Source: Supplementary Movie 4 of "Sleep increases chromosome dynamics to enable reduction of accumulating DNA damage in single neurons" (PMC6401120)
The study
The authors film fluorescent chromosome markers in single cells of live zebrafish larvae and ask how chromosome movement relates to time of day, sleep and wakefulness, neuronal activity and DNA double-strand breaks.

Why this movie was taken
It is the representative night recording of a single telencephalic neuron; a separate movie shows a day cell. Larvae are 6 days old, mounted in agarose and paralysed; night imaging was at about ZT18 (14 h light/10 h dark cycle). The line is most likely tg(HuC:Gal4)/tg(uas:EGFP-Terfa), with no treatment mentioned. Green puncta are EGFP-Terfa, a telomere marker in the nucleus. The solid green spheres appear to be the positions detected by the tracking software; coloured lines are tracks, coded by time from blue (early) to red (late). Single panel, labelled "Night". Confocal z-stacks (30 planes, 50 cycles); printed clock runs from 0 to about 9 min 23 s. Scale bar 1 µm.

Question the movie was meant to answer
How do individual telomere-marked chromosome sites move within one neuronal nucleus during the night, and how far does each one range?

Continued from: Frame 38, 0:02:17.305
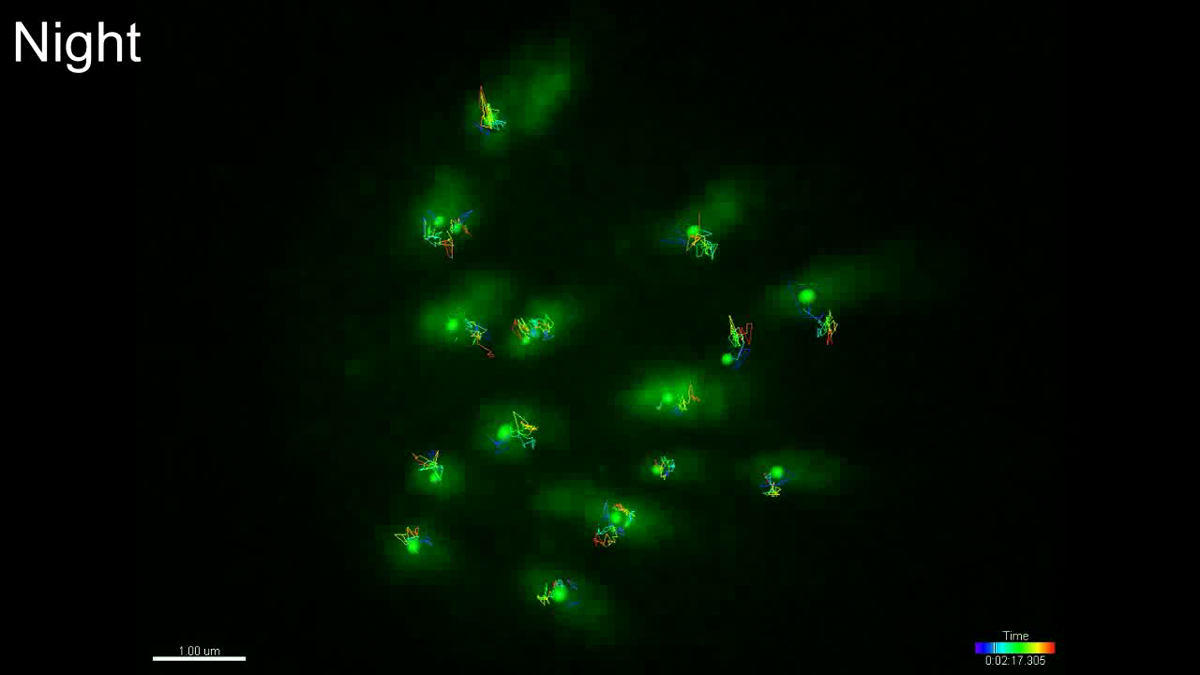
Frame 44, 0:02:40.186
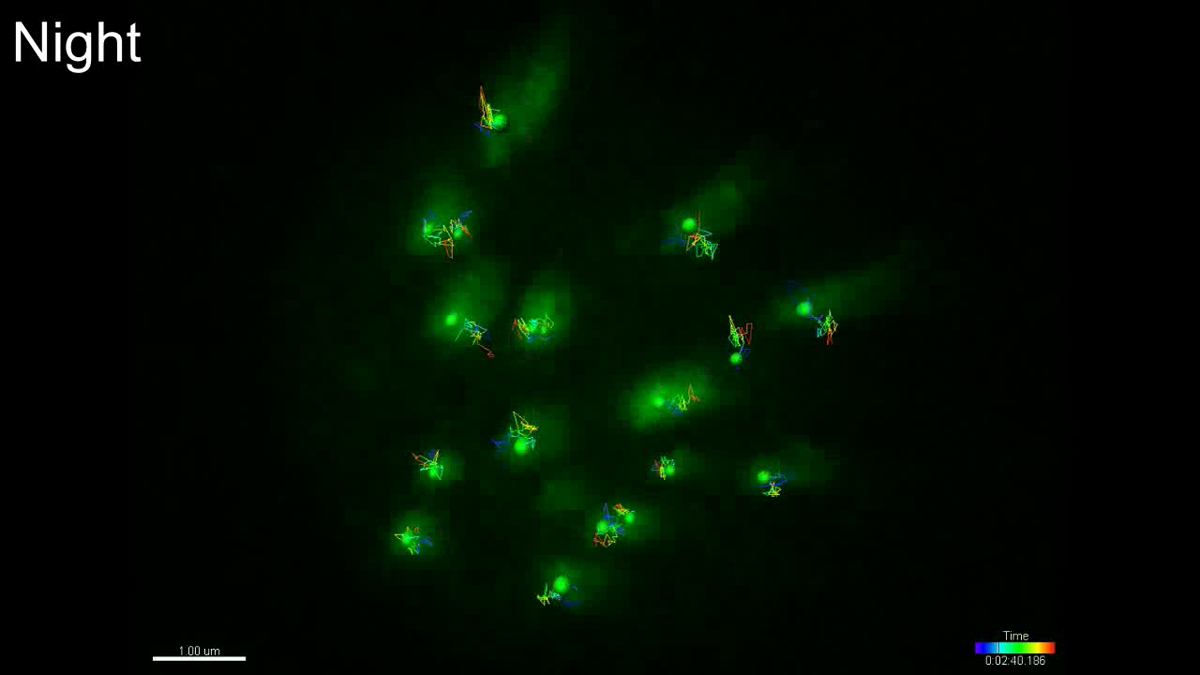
The chromosome ends in both close pairs move apart again, showing that their recent closeness was reversible. The lower pair's second marker returns, and the gap opens to about 0.2 and then 0.3 µm as the inner end steps away. The single marker seen last time is therefore best explained by overlap or a missed detection, not fusion. The upper-left pair widens from about 0.2 to 0.3 µm, though its markers are harder to separate.

The far-right telomere makes one step of about 0.15 µm back toward its later patch, then pauses about 0.3 µm short. The end left of centre reaches its later track in two steps, about 0.2 µm in all. The compactly tracked end crosses its territory but covers only about 0.1 µm, suggesting tighter restraint, probably from attachment or denser chromatin. The lower-right end stays nearly still, then jumps about 0.15–0.2 µm inward, opposite to the end left of centre, so motion remains intermittent and local.

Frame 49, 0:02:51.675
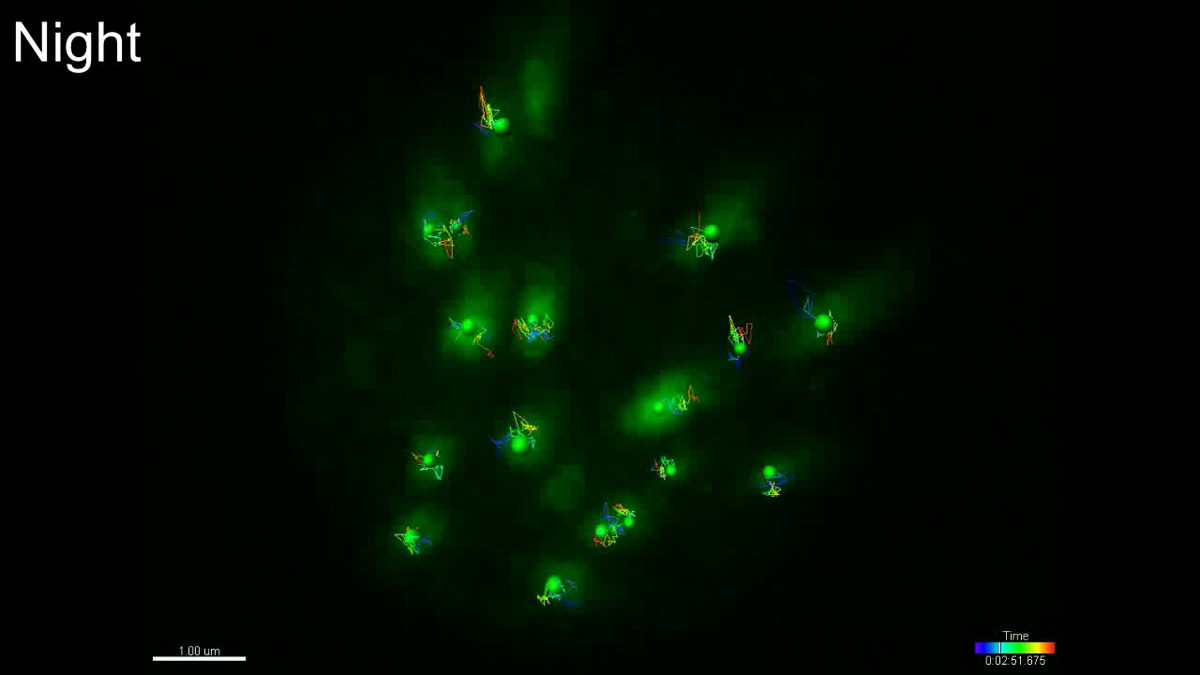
The far-right telomere ends its excursion, covering the remaining 0.25 µm or so in one step and landing on the patch where its later track concentrates. That makes a second return after a temporary departure, so loose restraint by its chromatin becomes more plausible, though a single jump could still be chance.

Part of this step may be shared. The upper-right end moves a similar distance and the outer left-centre end nearly 0.2 µm, both in roughly the same direction, and the long axis of the haze turns by about 25° at the same time, so the nucleus may have tilted or rotated slightly. A common movement still does not account for everything: the far-right end's nearest neighbour moves about 0.13 µm along the nucleus at a steep angle to these jumps, and the topmost, compactly tracked and left-of-centre ends barely move.

The outer left-centre step also brings it to within about 0.7 µm of its inner neighbour, so their earlier joint shift was at most a brief coupling. Both close pairs hold near 0.3 µm; the lower pair's members shift slightly together, but by little more than possible localisation error.

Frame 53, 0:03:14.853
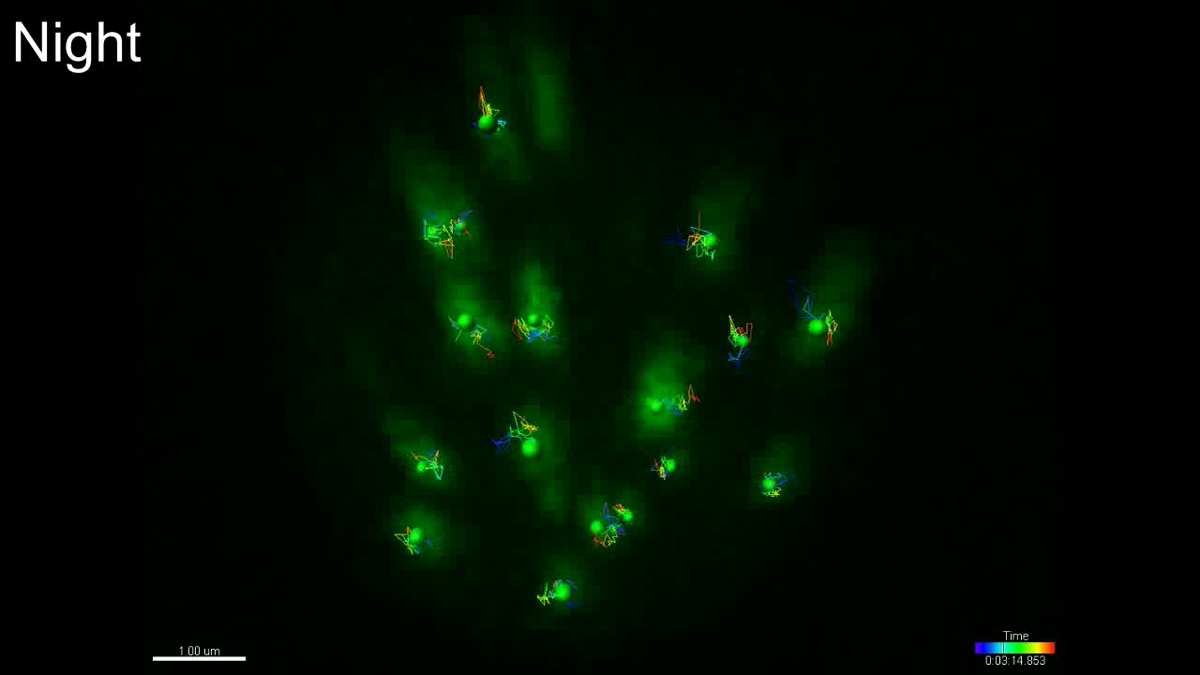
The chromosome ends make mostly short excursions now, and the far-right telomere's return holds. It moves about 0.15 µm off and then partly back, staying near the patch where its later track concentrates. This modestly supports restraint by its chromatin, though two steps cannot exclude chance.

The upper-right telomere also reverses, stepping about 0.15 µm sideways and recovering nearly all of it. Timing differs between sites: the lower-right end drops about 0.13 µm toward its later track and then stays put, whereas the lowest end is nearly still before moving 0.15–0.2 µm. Meanwhile the central end barely moves, and the left-of-centre one makes two steps of 0.1–0.15 µm in different directions. Local, intermittent forces explain this better than drift. The surrounding haze swings together across the nucleus without matching marker shifts, so it probably reflects depth projection, not chromatin flow.

The lower pair stays resolved, widening slightly to about 0.35 µm, and the upper-left pair holds near 0.3 µm, giving no new sign of coupling.

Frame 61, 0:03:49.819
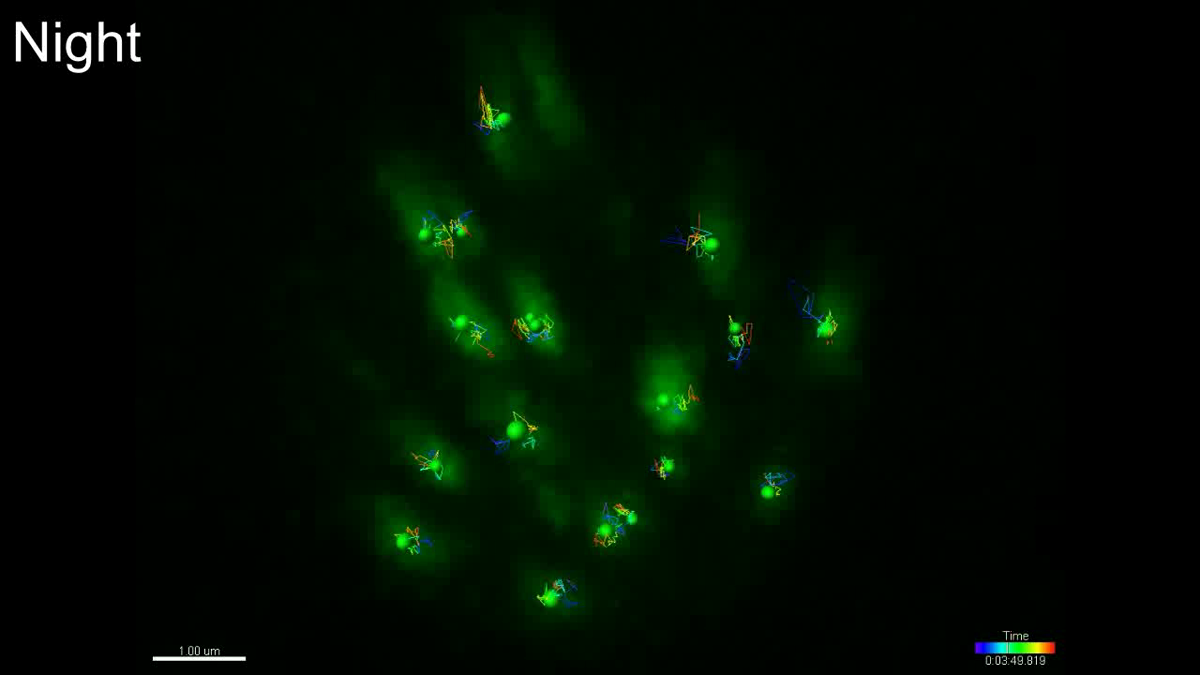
The end left of centre makes the clearest move, travelling about 0.25 µm over three successive steps from one edge of its territory toward the middle. Its own chromatin probably carries it, since the compactly tracked end stays within 0.05 µm throughout, though three steps the same way can arise by chance.

The two lower-left neighbours show how local this is: one shifts outward about 0.15 µm, mainly early, while the other jumps a similar distance inward one step later. A common push or nuclear rotation cannot explain that.

Restraint or chance reversal appears again at the upper-right end, which steps about 0.15 µm away and comes straight back, and in the lower pair, which opens from 0.35 to about 0.45 µm, then closes to 0.3 µm. The far-right end stays within its later patch, so its return has now lasted nearly a minute, strengthening the case for confinement. The upper-left pair widens to about 0.4 µm, mostly through its outer member.

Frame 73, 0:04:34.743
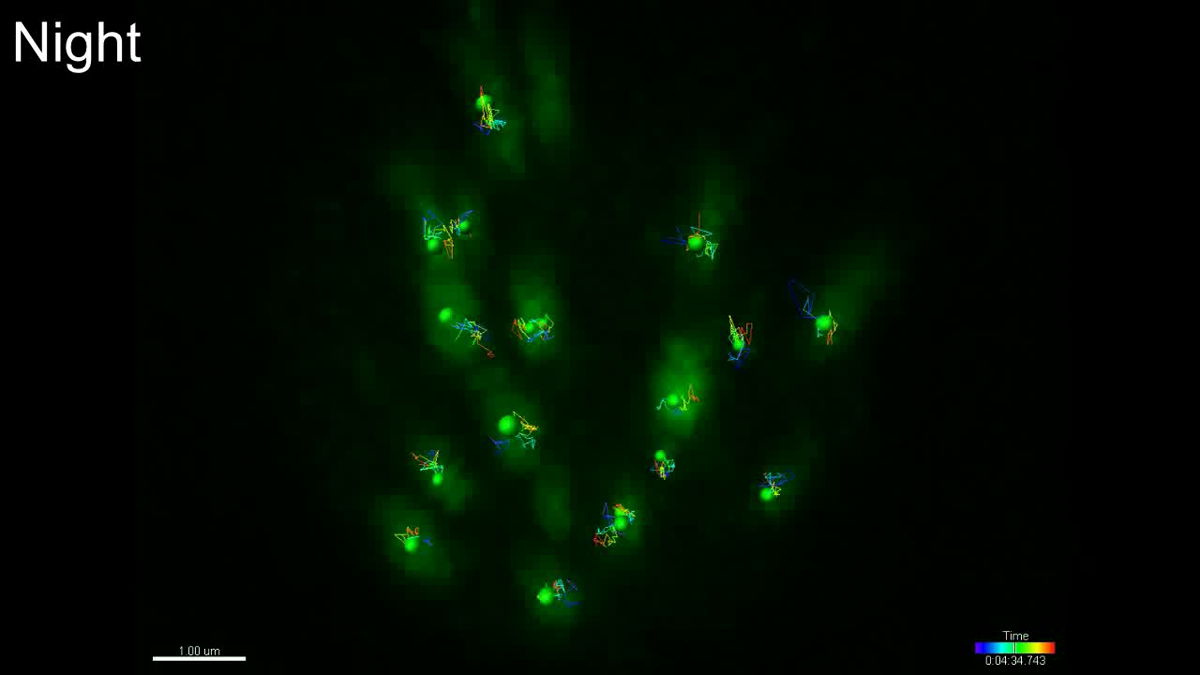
The chromosome ends spend most of these 45 seconds in small shuffles, apart from a swing of nearly 0.2 µm by the outer left-centre telomere that partly reverses, then several jump in the final step. The topmost and outer left-centre telomeres each move about 0.2 µm upward or outward, while the upper lower-left telomere drops about 0.15 µm the opposite way. Drift would not split neighbours like this, so forces on each end's own chromatin remain the better explanation. The outer left-centre marker stays within its EGFP-Terfa haze as it jumps, so this is probably not only a tracking error.

The compactly tracked end edges about 0.14 µm to its territory's border, and the far-right end stays in its patch.

The lower pair draws in from about 0.33 to roughly 0.15 µm, its markers nearly overlapping, whereas the upper-left pair closes to about 0.27 µm and reopens to 0.4. The inner left-centre site again shows two markers, now only about 0.1 µm apart, as it did more widely at the start; it may hold two ends, though at this spacing localisation error could split one.

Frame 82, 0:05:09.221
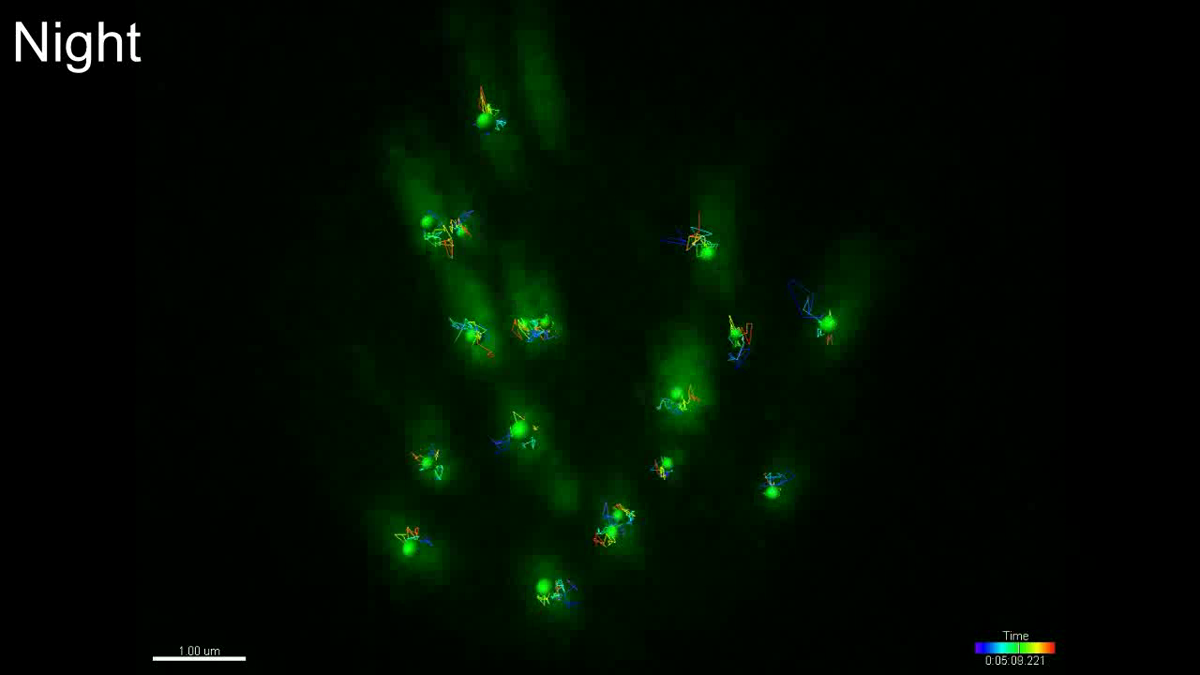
The chromosome ends that jumped last time now come back, the broadest sign of restraint so far. The outer left-centre telomere returns about 0.36 µm in three steps and the topmost drifts back about 0.2 µm, while the upper lower-left end waits, then jumps about 0.2 µm in the opposite direction to both. Elastic pull from each end's own chromatin would explain these different directions and timings better than nuclear drift, although exceptionally large steps tend to be followed by reversals by chance or through localisation error.

Other excursions stay short. The compactly tracked end moves 0.1 µm back from its border, and the far-right telomere remains in its patch, now for over two minutes. The upper-right end jumps about 0.2 µm outward and has not returned.

The lower pair reopens from near overlap to about 0.25 µm, then 0.2, arguing again against fusion. The outer upper-left end swings about 0.2 µm around its steadier partner. The inner left-centre site still shows two markers, now up to 0.19 µm apart, making two ends more likely.

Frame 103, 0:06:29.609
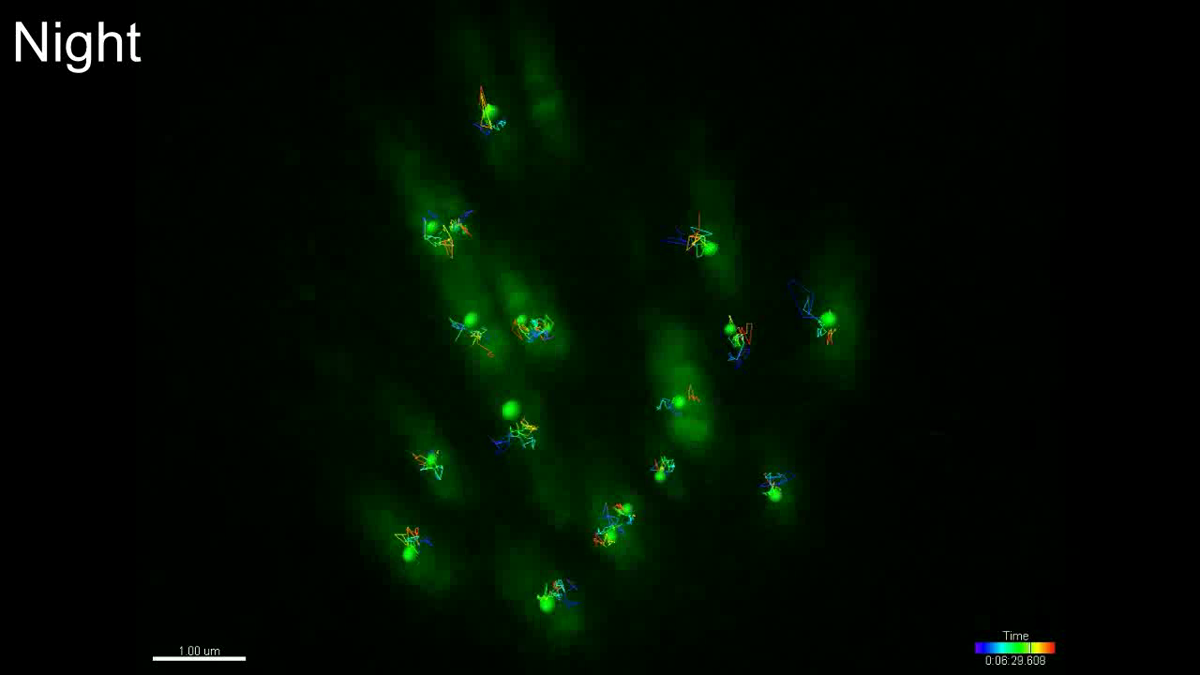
The end left of centre makes the interval's longest net move, about 0.3 µm within the last 23 seconds after about a minute of steps mostly near 0.1 µm. Release of stretched chromatin or a burst of ATP-dependent force could cause this, but no clear shift of its EGFP-Terfa haze accompanies the marker, so mislocalisation is possible.

The outer left-centre telomere moves the same way in three uneven steps, but the lowest and compactly tracked ends finish 0.15–0.2 µm the opposite way, which a common drift would not produce.

Restraint varies between sites. The far-right end has kept to its patch for about 3.5 minutes, while the upper-right end remains displaced after its outward jump, so return is not automatic.

The lower pair fluctuates between about 0.15 and 0.28 µm, again separating after near contact. The inner left-centre site shows two markers about 0.3–0.35 µm apart at three time points, making two chromosome ends much likelier than one split by localisation error.

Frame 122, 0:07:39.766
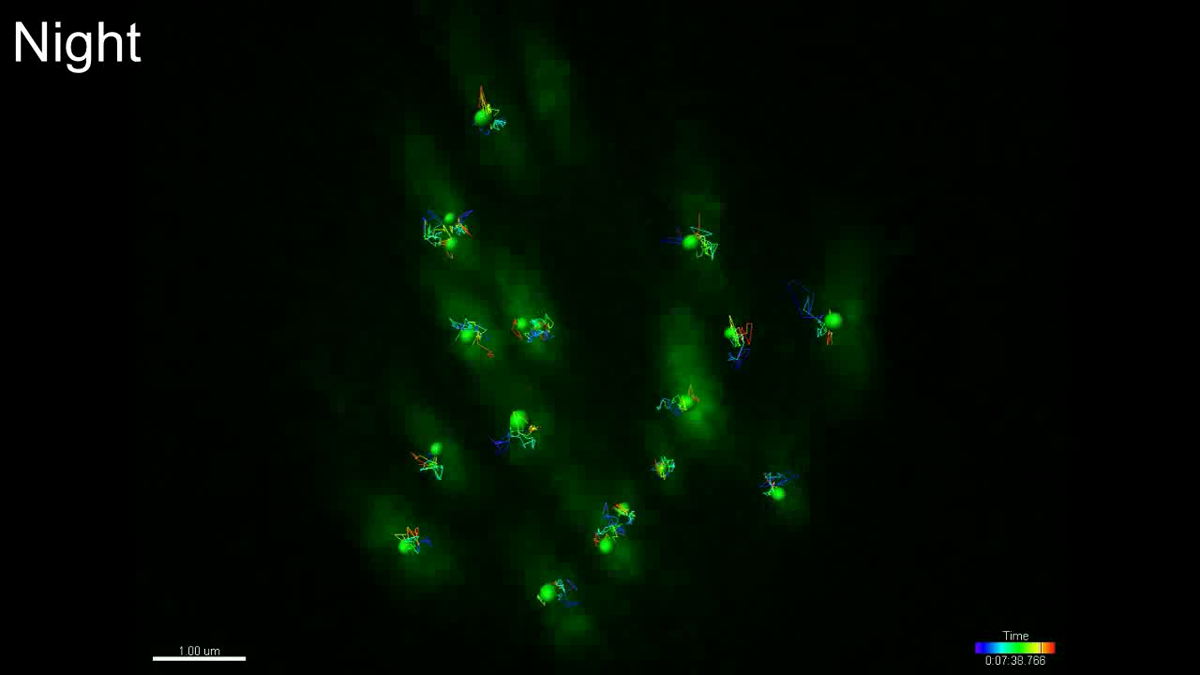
Restraint shows up again because several displaced ends come back, each on its own schedule. The upper-right telomere, which had stayed displaced, returns about 0.2 µm, mostly in the first step. The lower of the two lower-left ends moves outward about 0.25 µm over two steps, lingers there for about half a minute, then recovers most of it in one jump. In that same last step its upper neighbour, nearly still until then, jumps about 0.15 µm, while the topmost end drops about 0.3 µm the opposite way. Local chromatin forces fit this better than drift. The topmost end alternates between opposite jumps of 0.2–0.4 µm, which could be elastic recoil or poor localisation of a dim focus. The end left of centre also returns, about 0.2 µm.

The upper-left pair now makes its closest approach, with only one marker visible near 6:53; two reappear about 0.15–0.2 µm apart, one above the other, and open to 0.26 µm. Its closeness is therefore reversible too, although overlap in depth could produce it.

The lower pair widens gradually from about 0.3 to 0.45 µm, further evidence against stable association. The far-right end remains in its patch.

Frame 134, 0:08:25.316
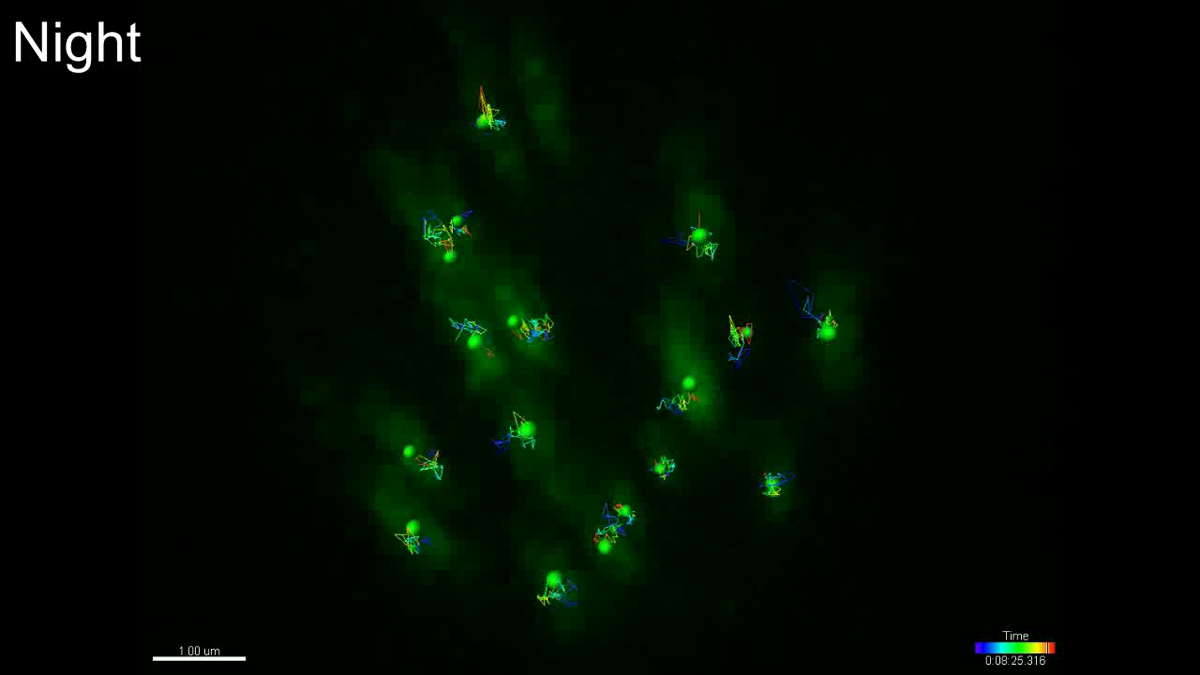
The chromosome ends now differ in how they leave their positions: some bounce back within seconds, others creep away and stay displaced so far. The upper lower-left telomere first steps back about 0.15 µm, then moves outward and remains there, ending about 0.3 µm from where it began. The central end edges about 0.2 µm one way, half of it in the last step. Such creeping could mean that the local chromatin is relaxing or shifting, though chance can also produce it.

By contrast, the lower of those two lower-left neighbours jumps about 0.2 µm, returns, then jumps again, and the upper-right end swings out and back. In the last step the lower lower-left and lowest ends move about 0.2 µm together while the outer left-centre and one upper-left end move about 0.2 µm oppositely, against common drift.

The lower pair closes from 0.45 to 0.3 µm and reopens, so its earlier widening was not lasting separation. The upper-left pair swings between about 0.16 and 0.38 µm. The far-right end has kept to its patch for over five minutes, and the compactly tracked end barely moves.

